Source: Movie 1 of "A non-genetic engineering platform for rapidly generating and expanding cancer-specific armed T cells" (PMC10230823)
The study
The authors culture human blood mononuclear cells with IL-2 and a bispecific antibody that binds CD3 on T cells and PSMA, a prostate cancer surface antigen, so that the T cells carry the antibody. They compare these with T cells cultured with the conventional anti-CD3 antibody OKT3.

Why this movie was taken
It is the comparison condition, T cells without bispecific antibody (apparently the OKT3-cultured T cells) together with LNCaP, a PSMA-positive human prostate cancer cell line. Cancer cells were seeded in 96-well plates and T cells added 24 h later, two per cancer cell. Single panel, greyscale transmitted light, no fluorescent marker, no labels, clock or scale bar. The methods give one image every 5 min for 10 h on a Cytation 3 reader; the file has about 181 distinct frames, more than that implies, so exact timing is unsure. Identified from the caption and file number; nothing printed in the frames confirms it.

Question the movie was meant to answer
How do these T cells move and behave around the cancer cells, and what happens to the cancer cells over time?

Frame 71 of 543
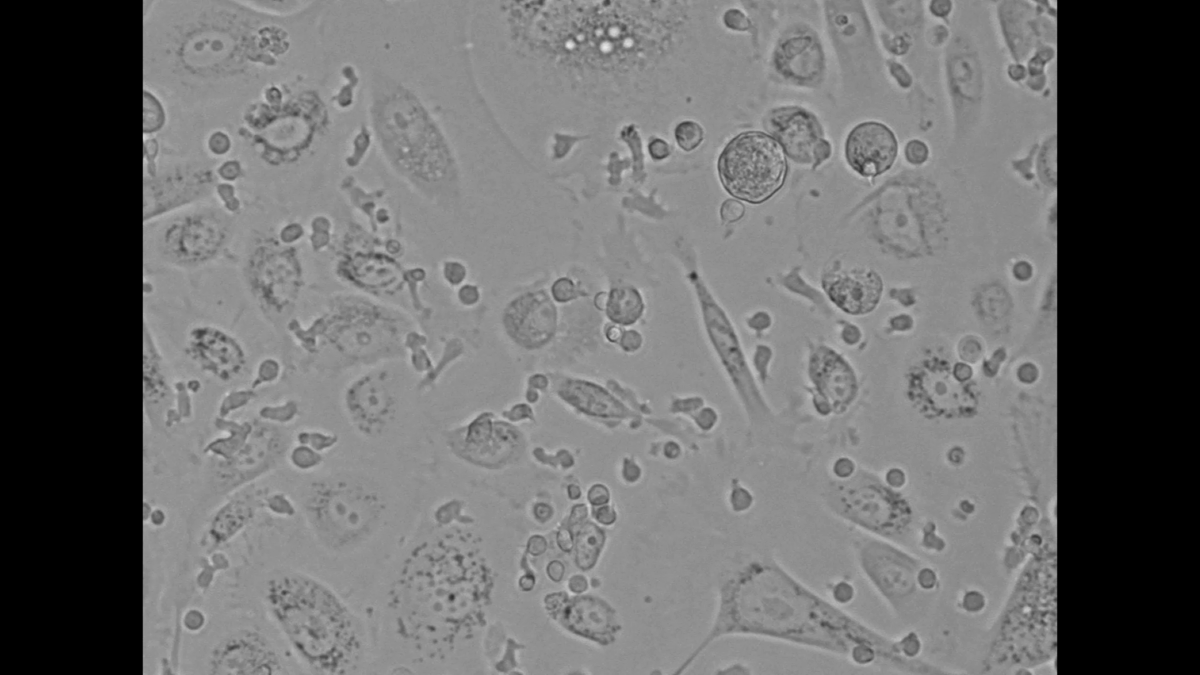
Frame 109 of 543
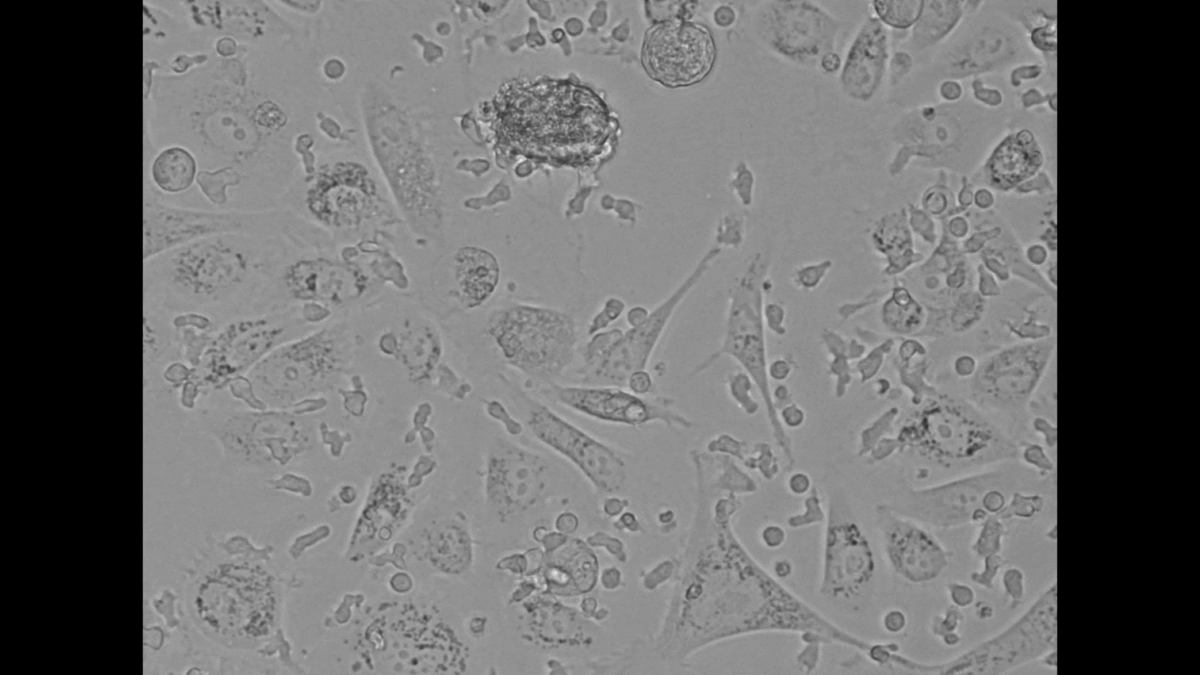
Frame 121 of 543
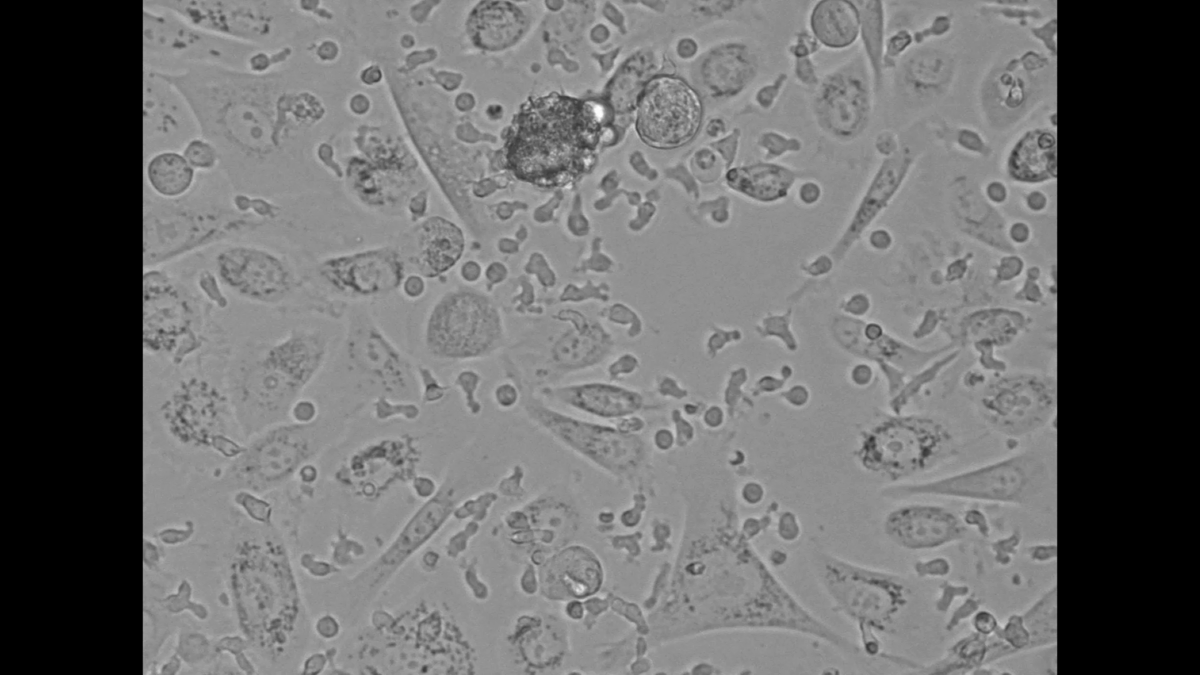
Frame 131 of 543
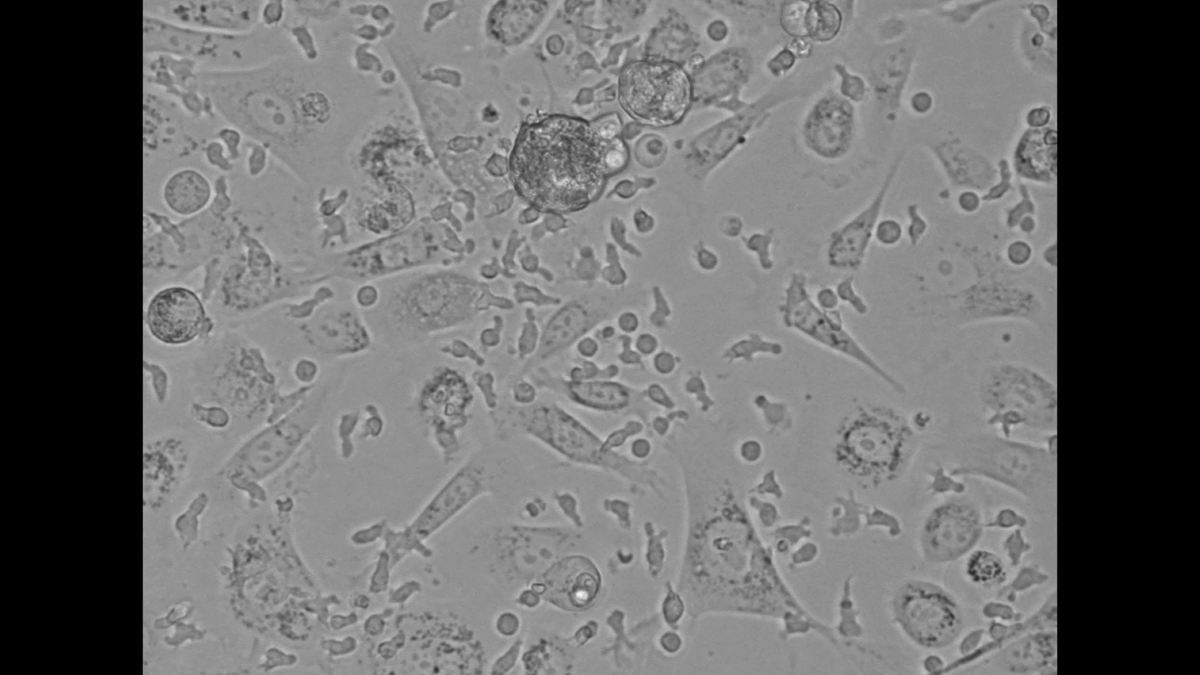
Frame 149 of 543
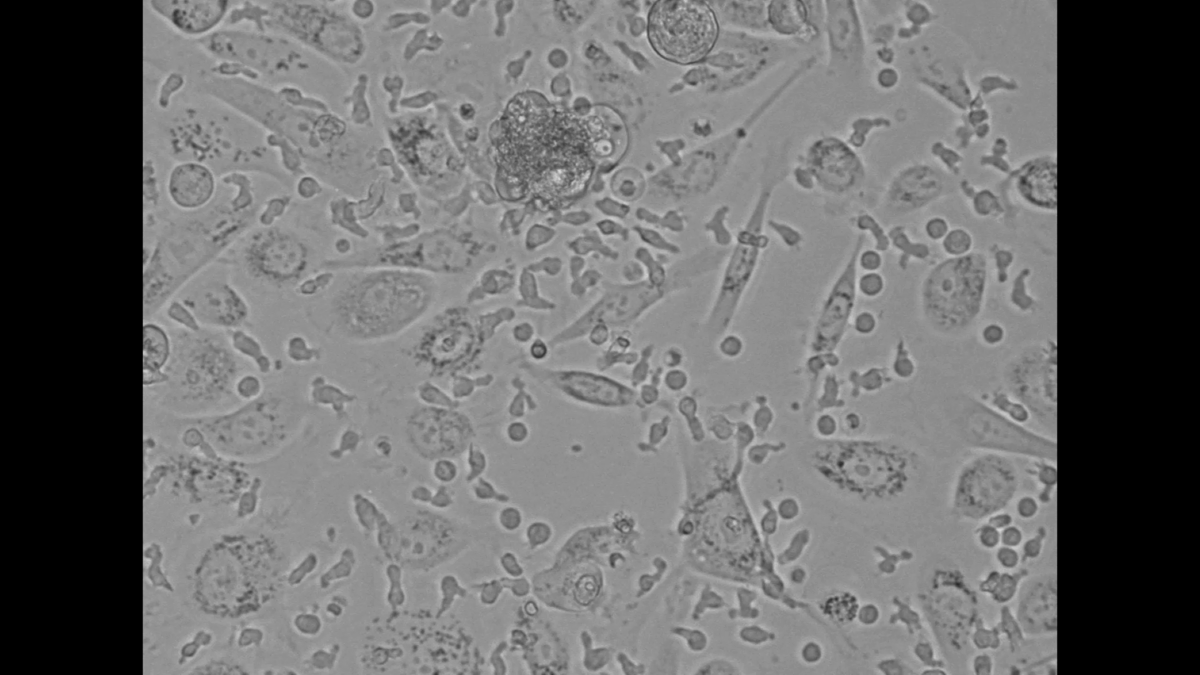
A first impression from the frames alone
A tumour cell crowded by small cells acquires a vacuole-enclosed body and keeps it for most of the movie. Seen: small cells pile in a chain over this site around frames 47-93. By about 109-131 a refractile body lies inside a clear round space in the tumour cell. A nested disc with a bright spot is still there in frames 437, 448 and 479, when the cell is round and loose, and bright globules flash beside it near frames 309, 340 and 386. Inference: the cell may have internalised a live or dying T cell or a neighbour (cell-in-cell, entosis or efferocytosis), so T-cell contact could end with the T cell lost rather than the tumour cell. The host's slow loss of adhesion could be a consequence. A fluid vacuole or overlap would look similar, and identity across the sampled frames is inferred.

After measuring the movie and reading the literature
"Swallowed" body is the dying cell's nucleus
In the one tumour cell examined, a round body that seems to have been swallowed is the cell's own nucleus, visible from the first image onward as the cell rounds up, swells and apparently dies, while bright immune cells cross it and move off again.

The first reader saw a tumour cell crowded by small cells that gained a vacuole-enclosed body and kept it while losing its grip. Crowding, nested disc and late drift are real in this one cell. The acquisition is not.

Viewed in every distinct image (one per three frames), the cell has an oval nucleus with one prominent nucleolus in frame 1. Placed by hand, the nucleolus is followed through the crowding in 41 of the 48 images to frame 142, moving about 11 pixels at most between images. An enlarged overlay of all 12 images from 109 to 142 shows it inside the nucleus as that rounds up. Hand-fitted outlines fall from roughly 860-1000 to 550 square pixels between frames 103 and 136. This rounded nucleus is the "nested disc with a bright spot". The spot is found in the ring at 31 of 32 sampled frames from 145 to 331, and the cell remains recognisable through 382-427 and until it leaves near 508. My automatic steps did worse: a check's refinement slipped off the nucleolus in several images of 109-142, and an automatic forward track failed. The identity therefore rests on hand tracking.

The refractile bodies near frames 76-142 are something else. They shift between images, two are sometimes present, and at 115, 124 and 133 one straddles the cell border; at 136 none remains and the ring is complete. Later flashes again come and go. The simplest reading is small cells passing over the tumour cell. Brief entry and exit cannot be excluded without optical sections, and lymphocyte entry into tumour lines, PC-3 included, is published.

The tumour cell's fate looks like ordinary swelling death, resembling published oncosis. That is inferred: there is no viability dye, rounding alone shrinks a nucleus in projection, and one cell cannot show that T cells caused it.

One caution matters more than the finding. By eye, four of the five Figure 3D conditions resemble a movie file numbered one later than captioned, most clearly OKT3/LNCaP with file 2. File Movie 1 instead resembles Movie 7, captioned PC-3. It is probably a PC-3 culture; Supplemental Figure 6, which could settle this, could not be displayed. The paper does not describe this cell. Low interest.

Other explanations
(a) Persistent internalised T cell or neighbour (entosis, efferocytosis). Against: ring and nucleolus predate the crowding and are followed through it; no second nucleus at 136-139. About 0.02.

(b) Brief T-cell entry and exit (emperipolesis) at about 82-133. For: bright bodies lie inside the outline beside the nucleus, and one straddles the edge at 115, 124 and 133. Against: positions shift, two at once in some images, and similar bright bodies cross the flat cell at 40, 43 and 52. A cell on top looks the same without z-sections, so not excluded. About 0.12.

(c) Lone fluid vacuole. Against: it holds the nucleolus followed from frame 1. About 0.02.

(d) Mitotic rounding. Against: nuclear outline and nucleolus persist, no division seen. About 0.02.

(e) Focus. It can change the nucleolus from dark to bright, not create the lasting outline.

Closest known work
Nearest: PMC11393741 (opened, passages), review of oncosis: swollen cell and nucleus, chromatin gathered at the nuclear membrane and nucleoli, blebbing. Same: late swollen cell and nucleus. Differs: here the outline first contracts and the trigger is unknown. Left as new: nothing that one unlabelled cell can establish.

PMC3610684 (opened, passages): immune cells enter many tumour lines; PC-3 forms heterotypic cell-in-cell at up to 5-10% with some effectors, no entosis. Bears on brief entry. Differs: labelled cells there, enclosure unproven here.

PMC3824662 (opened, passages): vacuole-wrapped killer cells die inside tumour cells (emperitosis), which resembles the first reader's inference; here the body is the host nucleus.

PMC12384366 (abstract opening only): label-free HeLa necrosis with rupture and loss of adhesion.

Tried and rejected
Tracing the inclusion back: it merges with the frame-1 nucleus. Automatic refinement in a check: off target in several images of 109-142, values dropped, including the earlier dark-to-bright contrast claim. Automatic forward track: failed, replaced by hand anchors. Bright-blob threshold: misses visible bodies, so no dwell time claimed. Ring-in-cell search in Movie 7: rounded, blistered cells, no clear inclusion. Clock time not assigned because the methods (10 h), supplement (8 h) and 181 images disagree.

